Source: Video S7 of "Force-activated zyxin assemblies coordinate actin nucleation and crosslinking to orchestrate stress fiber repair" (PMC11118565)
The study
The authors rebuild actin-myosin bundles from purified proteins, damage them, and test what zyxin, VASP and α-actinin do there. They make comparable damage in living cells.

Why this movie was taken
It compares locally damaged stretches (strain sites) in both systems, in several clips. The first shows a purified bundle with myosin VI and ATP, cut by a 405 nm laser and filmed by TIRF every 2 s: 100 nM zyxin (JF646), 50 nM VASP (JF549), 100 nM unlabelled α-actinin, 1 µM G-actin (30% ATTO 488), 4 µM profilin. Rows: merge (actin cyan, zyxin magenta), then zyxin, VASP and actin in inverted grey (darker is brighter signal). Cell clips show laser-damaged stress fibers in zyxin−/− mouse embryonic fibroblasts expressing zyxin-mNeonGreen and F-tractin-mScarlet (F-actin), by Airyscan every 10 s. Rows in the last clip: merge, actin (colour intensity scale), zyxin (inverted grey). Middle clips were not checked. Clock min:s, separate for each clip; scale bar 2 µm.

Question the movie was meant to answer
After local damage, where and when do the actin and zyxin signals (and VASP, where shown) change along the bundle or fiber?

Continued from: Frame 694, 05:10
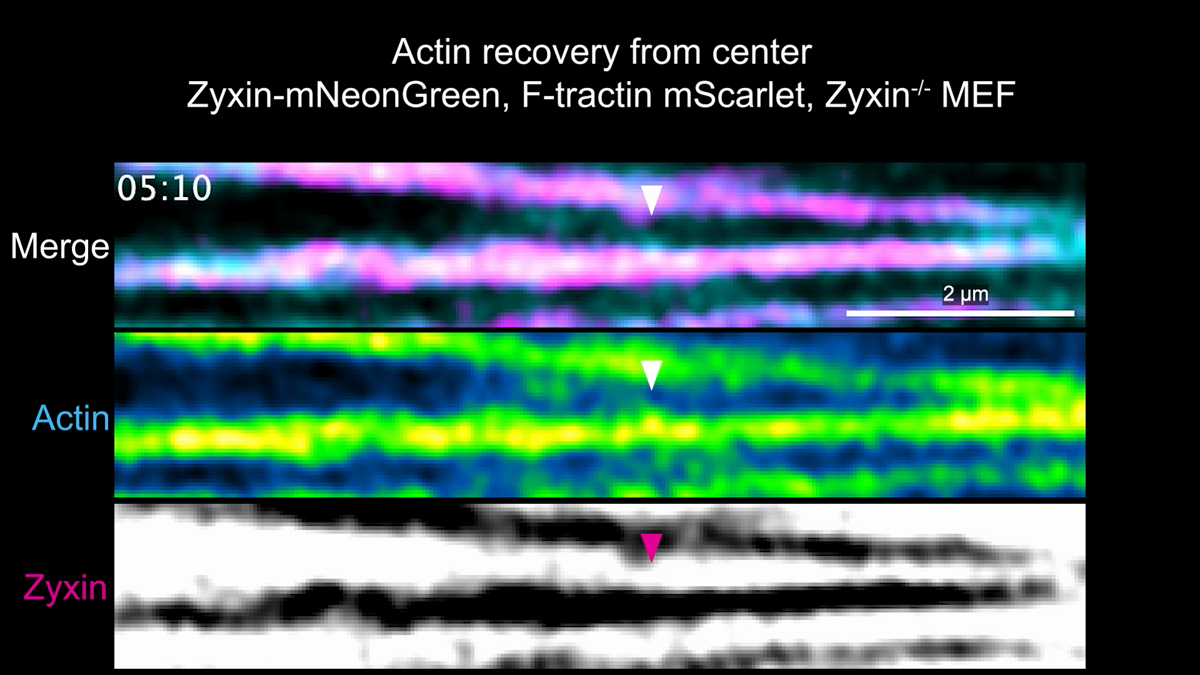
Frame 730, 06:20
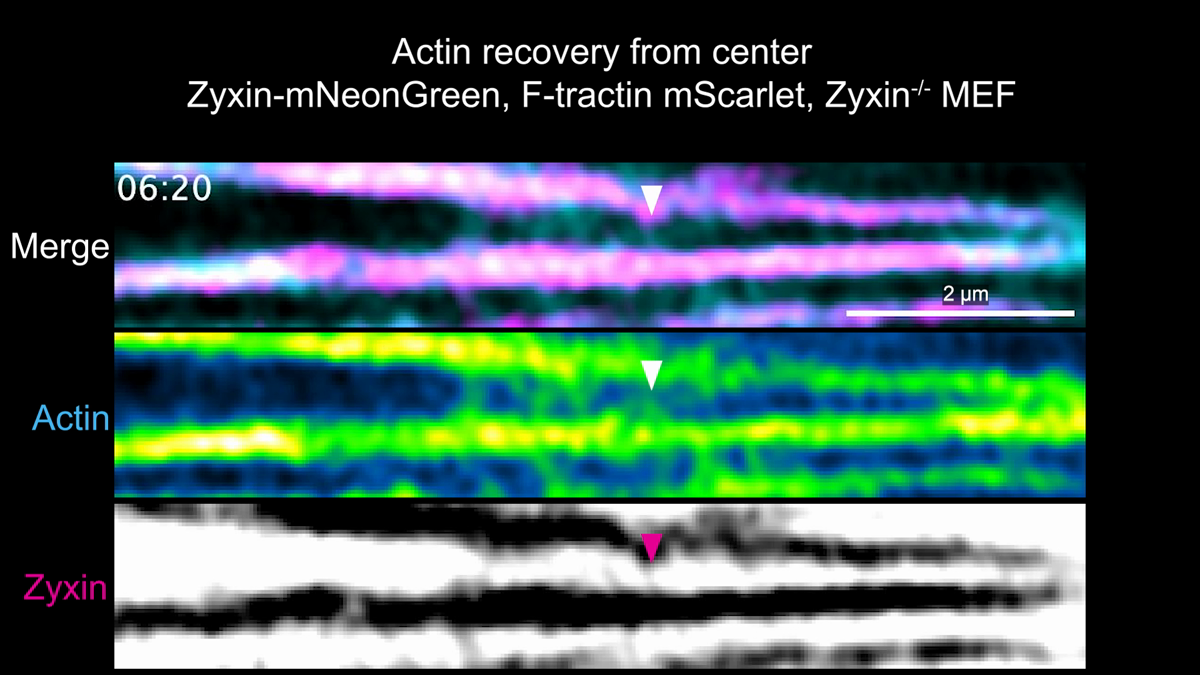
The main fiber has stopped gaining actin and is now holding its repair while part of it weakens. Actin in the half of the segment toward the thinner flank stays near its 05:10 level, but from about 05:40 it dims for roughly a micrometre where the new cable meets that flank, and also slightly near and beyond the marker. Zyxin is also thin at that junction, between the flank's end patch and the repaired band. The flank probably still pulls there, though filament loss would look similar. So load sharing, which I suggested earlier, is incomplete, but the fiber stays connected.

Zyxin elsewhere in the segment remains dense, so over a minute of near-plateau actin has not visibly released it, within the limits of saturation.

The neighbouring strand may still be mending: zyxin closes a weak break by about 05:30, and actin there brightens. Both signals rise across the whole field at about that time, however, so a focus change could produce this. Faint actin strands also link the fibers beside the repaired segment, some carrying thin zyxin threads. These may be side links under load, possibly pre-existing filaments regaining label.

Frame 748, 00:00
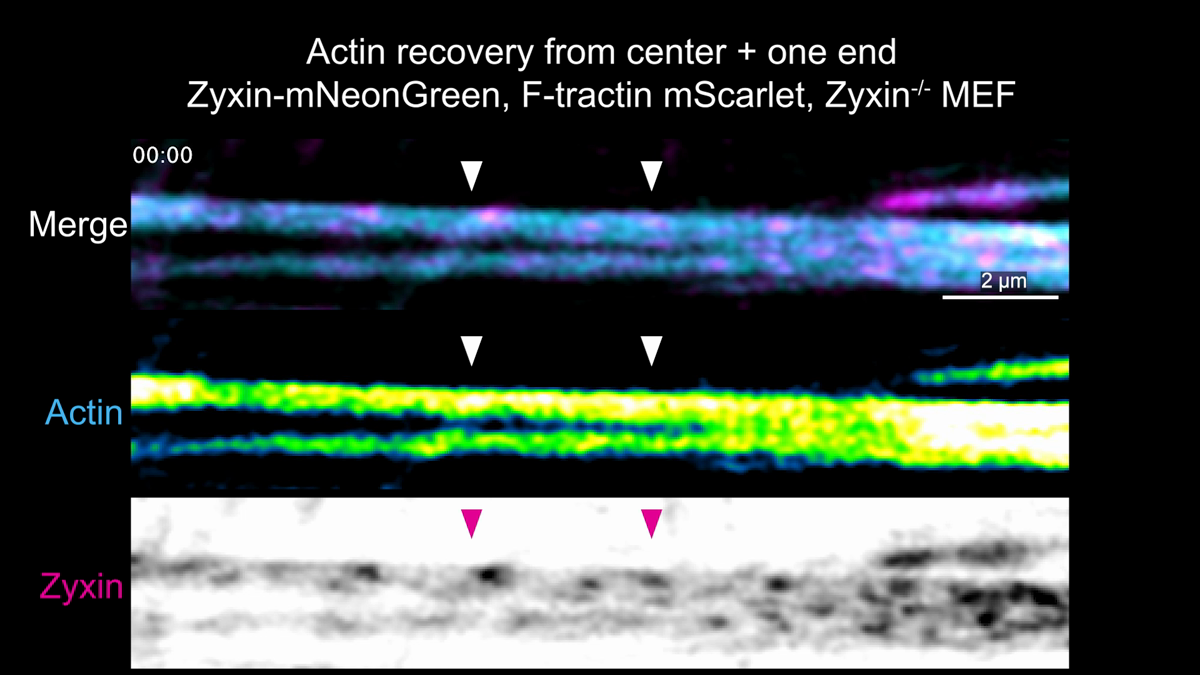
This is another stress fiber at its starting state, so its full actin cable does not show the last repair finishing. Two F-actin strands run side by side and unbroken past both markers, with faint actin bridging them in places, then merge into a thick bundle on one flank. If both are tensed by myosin II, the thinner strand could take up load when the thicker one is weakened, but that is a guess.

Zyxin is weak along both strands. It forms small patches roughly 1–2 µm apart on the thicker strand, the strongest beside one marker, and is more diffuse on the thinner one. The merged flank holds denser zyxin patches. The elongated zyxin patch at the tip of a separate strand, where actin is weaker, may be a focal adhesion, another known zyxin site.

The two markers, about 3 µm apart, probably flag separate sites of later actin recovery. Low zyxin between them leaves room to see recruitment; no damage is evident yet.

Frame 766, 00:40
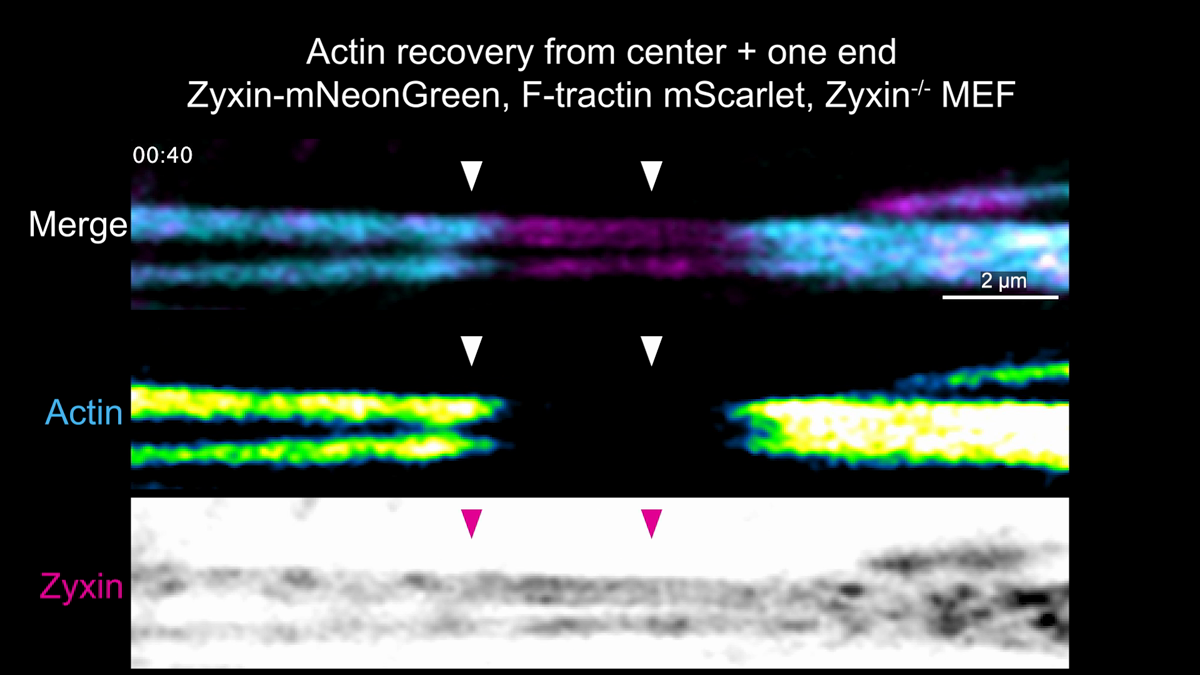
Both strands have been weakened and then recoil abruptly, as the second cell fiber did, but over a longer distance. By 00:30 F-actin only dims over a short stretch near the second marker, and zyxin fades there too, so bleaching probably contributes. By 00:40 a nearly actin-free gap of about 4 µm spans both strands. Zyxin patches on either flank, if tracked correctly, each jump outward about 1.1 µm within 10 s. That movement accounts for roughly 2.2 µm of the gap, leaving a damaged zone of under 2 µm. Such speed fits elastic recoil of flanks under myosin II tension.

The thinner strand lost its actin too, so it could not take over the load as I had guessed.

Zyxin already lines both strands across the gap as continuous, moderate bands, back to about its starting level. Stretching and bleaching alone should leave it lower, so this is probably fresh recruitment to surviving strained filaments too sparse for F-tractin to show. Meanwhile the flank patches fade, perhaps as relaxing filaments release zyxin. No actin recovery is visible yet.

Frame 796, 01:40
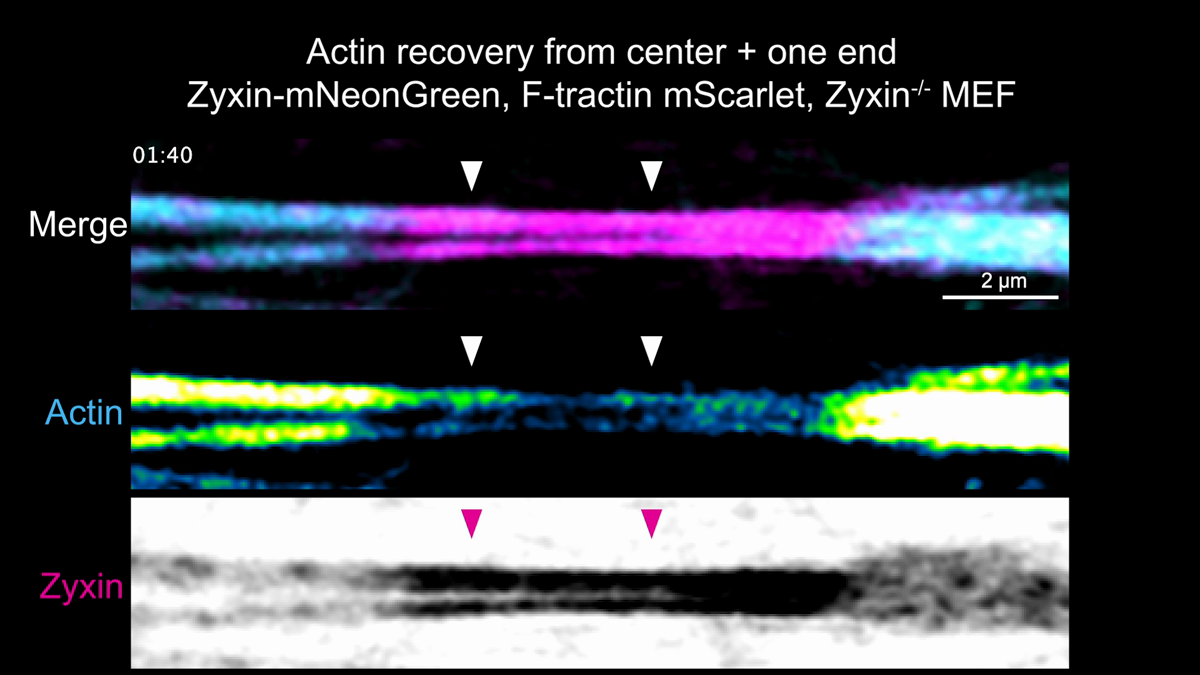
The damaged bundle keeps yielding, but more slowly, while zyxin loads heavily onto the stretched segment and actin begins to return. The actin-poor gap widens from about 4 to 5 µm in the first 10 s, then to roughly 7.5 µm by 01:40. Recoil seems to be giving way to slower myosin II-driven shortening of the flanks, whose actin brightens as if compacted. The two strands also draw together within the gap, as thinned strands under tension might.

Zyxin is densest toward both ends of the gap by 01:10, then fills much of the thinner middle, although display saturation hides further gains. Its elongated patch on the side strand disperses, consistent with a focal adhesion losing tension, but that is a guess.

Actin follows: specks at 00:50, a faint thread by 01:10, then stronger signal around both markers and toward the thick flank. The signal near the first marker adjoins a flank, so growth from that end, local assembly and filaments left behind by the retreating flank all remain possible. The stretch between the markers stays weakest.

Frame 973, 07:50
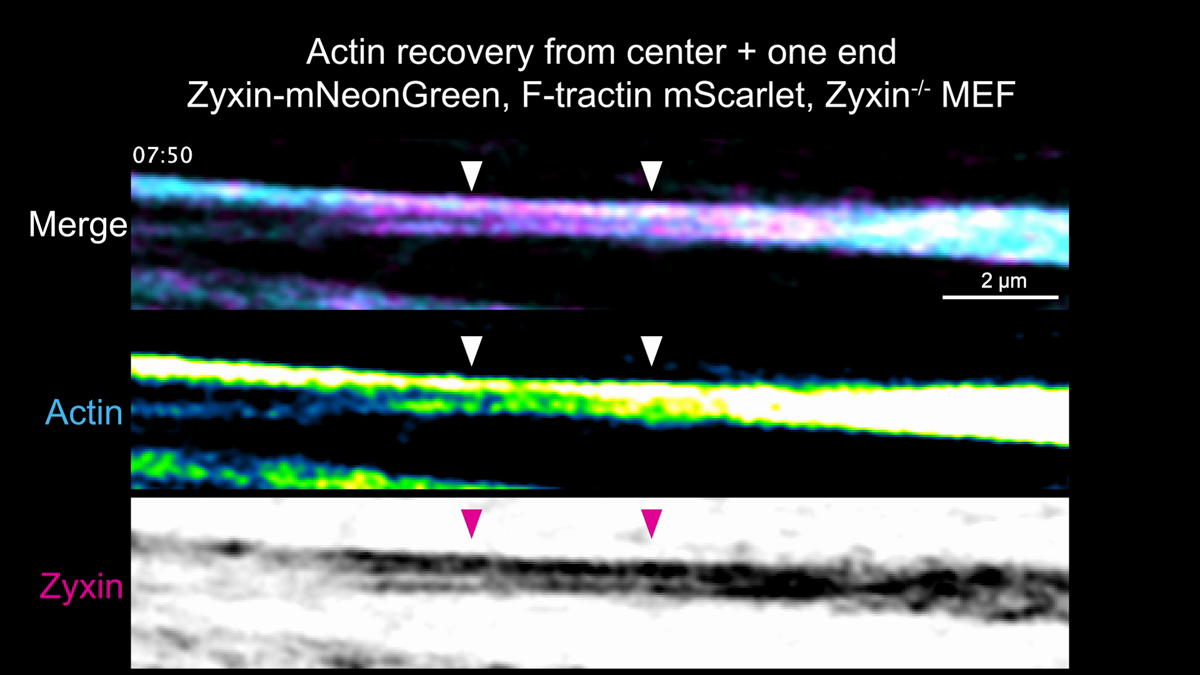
The cell has rebuilt a continuous actin cable and is now letting some zyxin go from the repaired segment. Actin rises fastest up to 03:40, then thickens slowly until the main strand nears display saturation across most of the former gap. By 02:40 bright actin near the first marker is set off from its flank by a dimmer stretch, most clearly on the thinner strand, which favours local assembly there. At the thick flank, near-saturated actin also spreads about 1.5 µm inward, so repair uses that end too, by polymerization, sliding or bundling.

Zyxin thins into paler streaks and patches as actin fills in. Part of this is a sudden drop at 03:00, when actin dims too, which suggests a focus change; the further decline is gradual and modest. Zyxin rises meanwhile in the thick flank and its patches reappear, so bleaching alone is unlikely; this fits load returning to the flanks and releasing zyxin from the repaired site. At spontaneous strain sites in other cells, zyxin likewise dissipates as actin is restored (PMC3749209).

Repair is uneven: beyond the first marker, the thinner strand loses most of its flank actin by 04:50, perhaps dismantled after losing tension or merged into its partner. A neighbouring strand gains actin and zyxin, possibly taking load, though it also drifts into view.

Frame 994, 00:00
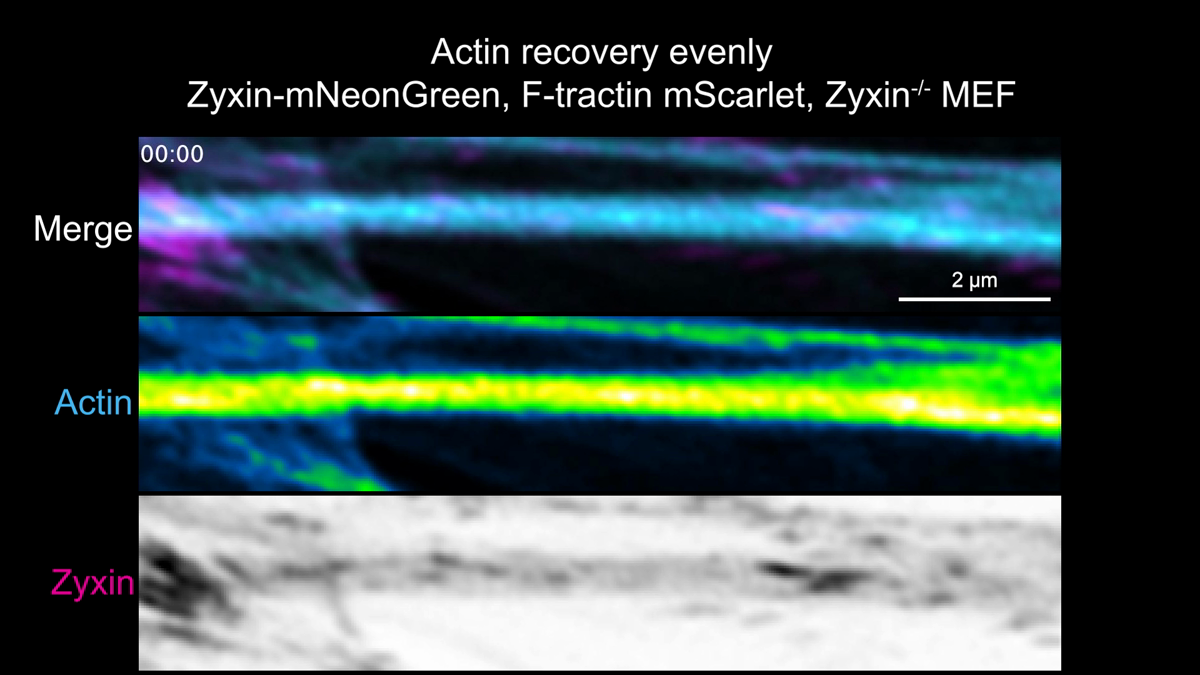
This is another fiber before visible damage, so its full actin cable does not show the last bundle's repair finishing. One F-actin cable runs unbroken across the field at fairly uniform density. A thinner strand converges with it on one flank, and fine oblique strands fan away near the other end. If these are mechanically linked, they could limit recoil, but that is a guess.

Zyxin is weak and diffuse along most of the cable, including a central stretch of nearly 4 µm with plentiful actin, so again actin alone does not concentrate it. A pair of elongated patches sits on the flank near the converging strand. The densest zyxin forms oblique streaks at the opposite end, partly beside the cable where actin is sparse, probably focal adhesions.

No site is marked, but the clip is labelled as even recovery. That predicts actin rising together along the damaged segment, rather than from its centre or ends. Low zyxin and mostly unsaturated actin should make this readable.

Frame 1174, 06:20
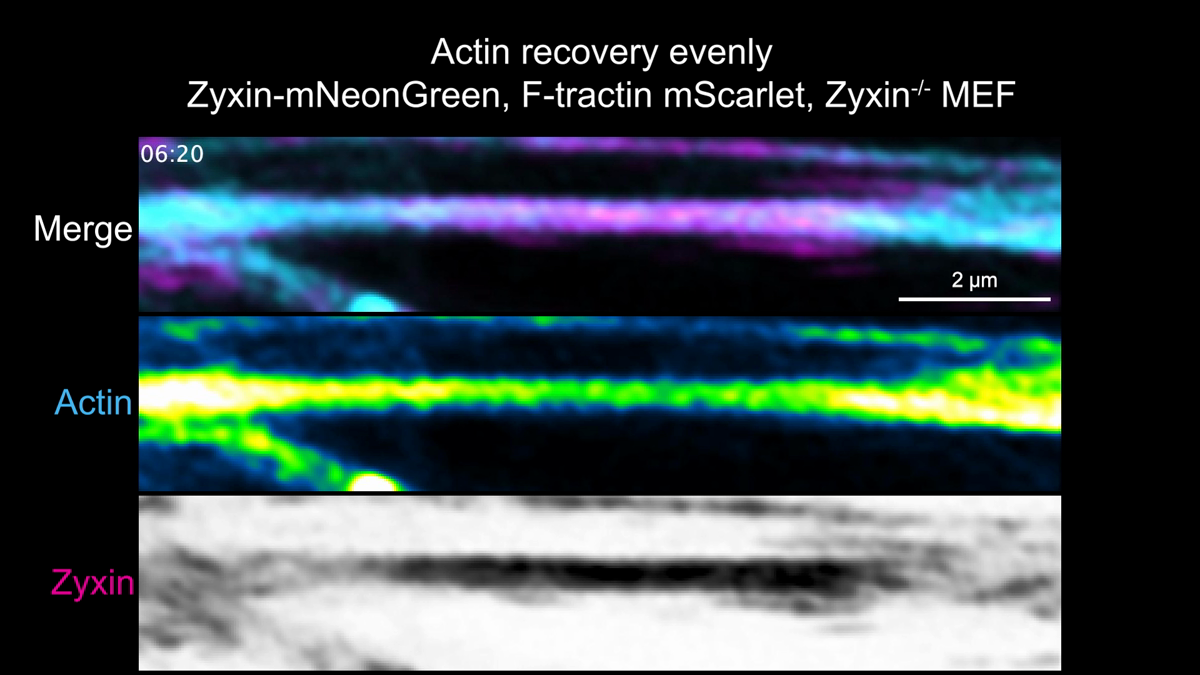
The fiber rebuilds actin along its whole stretched segment at once, after coating that segment with zyxin. At 00:30 central zyxin dips and actin starts to dim, probably the laser hit with some bleaching. By 01:00 about 1.4 µm has lost most F-actin, but zyxin is only back near its starting level. Zyxin rises by 01:10 and is dense by 01:20, and by 02:10 it fills a gap of roughly 4 µm over only a faint actin thread, again favouring recruitment to strained surviving filaments.

The gap reaches about 5 µm by 03:10, then widens little. Most retreat is on the flank toward the probable focal adhesions, whose zyxin fades, perhaps as tension drops, although bleaching could contribute. My guess that side strands might limit recoil therefore finds little support.

Actin rises fastest up to 04:10, then more slowly, with no front advancing from either flank. This fits dispersed assembly, probably VASP-assisted, though F-tractin exchange could add. At 06:20 the cable is continuous but weaker mid-segment, and zyxin persists.

The neighbouring thin strand also loses actin and gains zyxin, yet recovers little actin, so zyxin arrival alone does not guarantee repair.

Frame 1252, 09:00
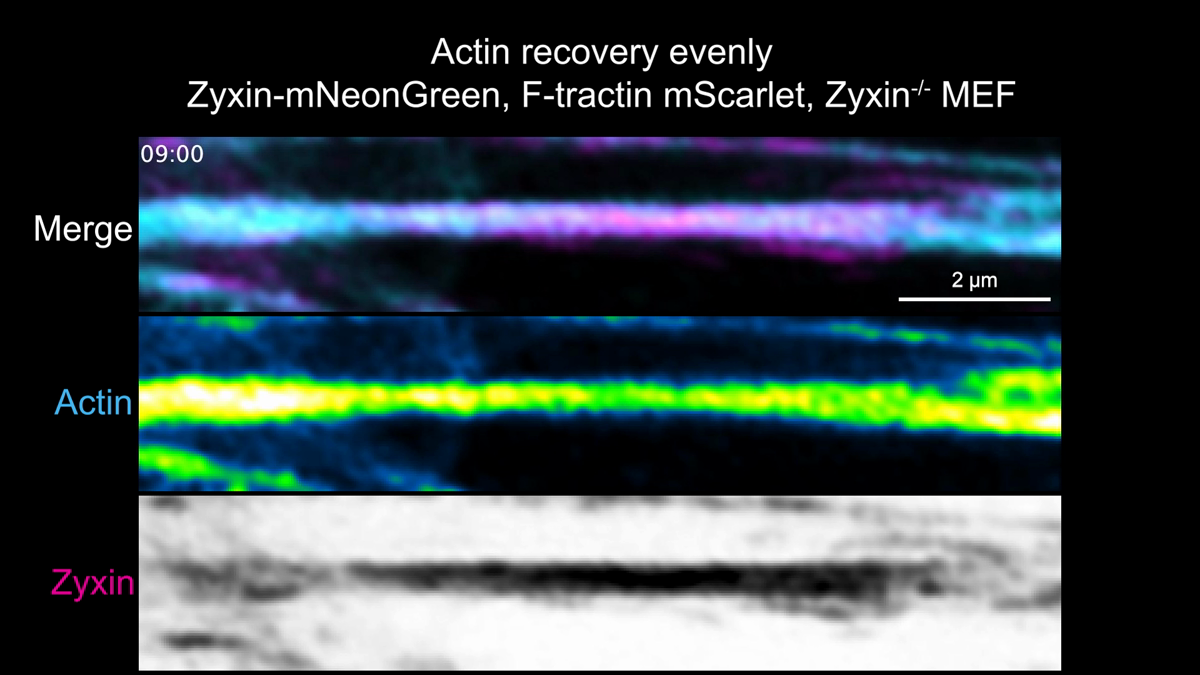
The main fiber gains a little more actin until about 08:00 and then holds a continuous but uneven repair. Actin along the former gap stays weakest near the middle. "Even" recovery therefore describes actin returning along the whole segment together, not full restoration.

Zyxin remains dense in the cable, as in the second cell fiber, though saturation could hide partial release. The zyxin zone also extends into the flank with the converging strand, where actin dims and its bright edge recedes. That flank is probably still thinning under myosin II tension, with zyxin following the strain, although filament loss would look similar. On the opposite flank, toward the probable focal adhesions, actin fills back beside the gap and diffuse zyxin gathers into patches along the cable, perhaps as load returns, but clear release from the repaired site does not accompany it.

Beside that adhesion-side flank, an oblique strand peels away and its bright actin cluster breaks up, while a faint actin sheet spreads nearby, possibly lamella. The main cable stays continuous despite losing this neighbour.

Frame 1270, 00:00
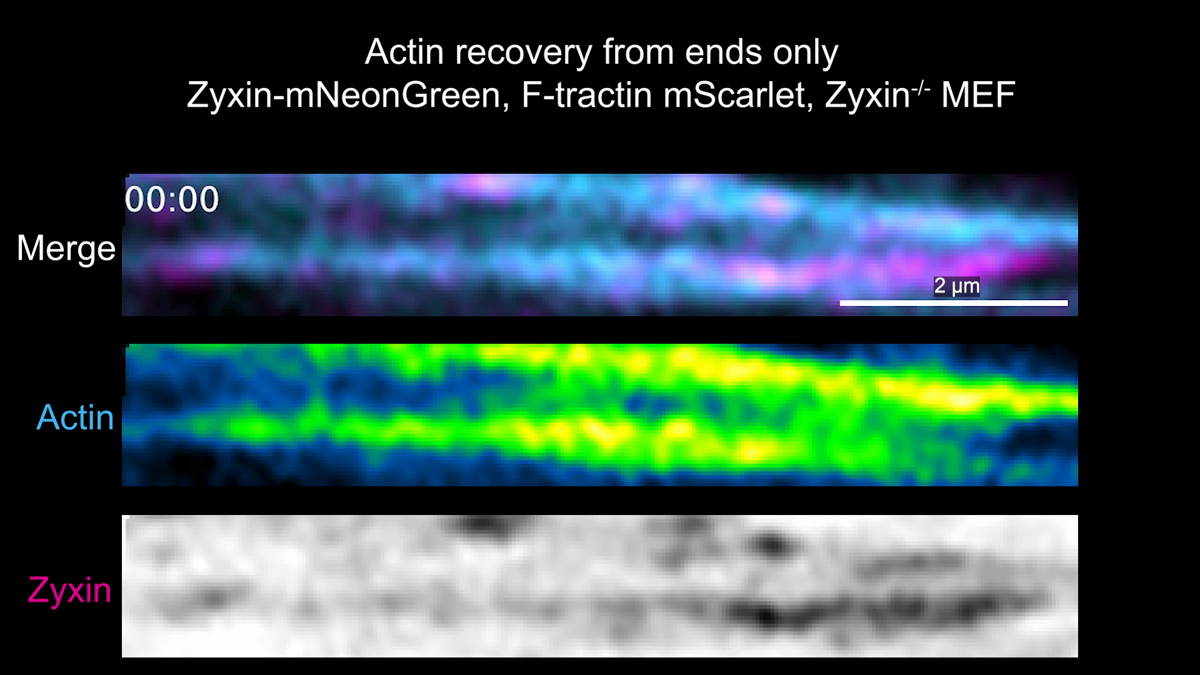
This is another fiber in its starting state, so it says nothing further about the last repair. Two F-actin strands run side by side and unbroken, converging toward one flank, with weaker, mesh-like actin linking them. Both look beaded and less compact than the last cable. If the strands are mechanically coupled, one could limit how far the other stretches once damaged, but that guess found little support earlier.

Zyxin is weak along roughly 4 µm of the lower strand despite plentiful actin, with a faint patch near its thin end. It is densest near the convergence, extending as a streak of about 2.5 µm to where that strand's actin fades, possibly a focal adhesion. The upper strand carries a few discrete patches, probably dense bodies.

No damage is evident. The clip's label, recovery from ends only, predicts actin returning beside the flanks while the middle lags. If zyxin nonetheless coats the middle, recruitment alone would not determine where actin regrows.

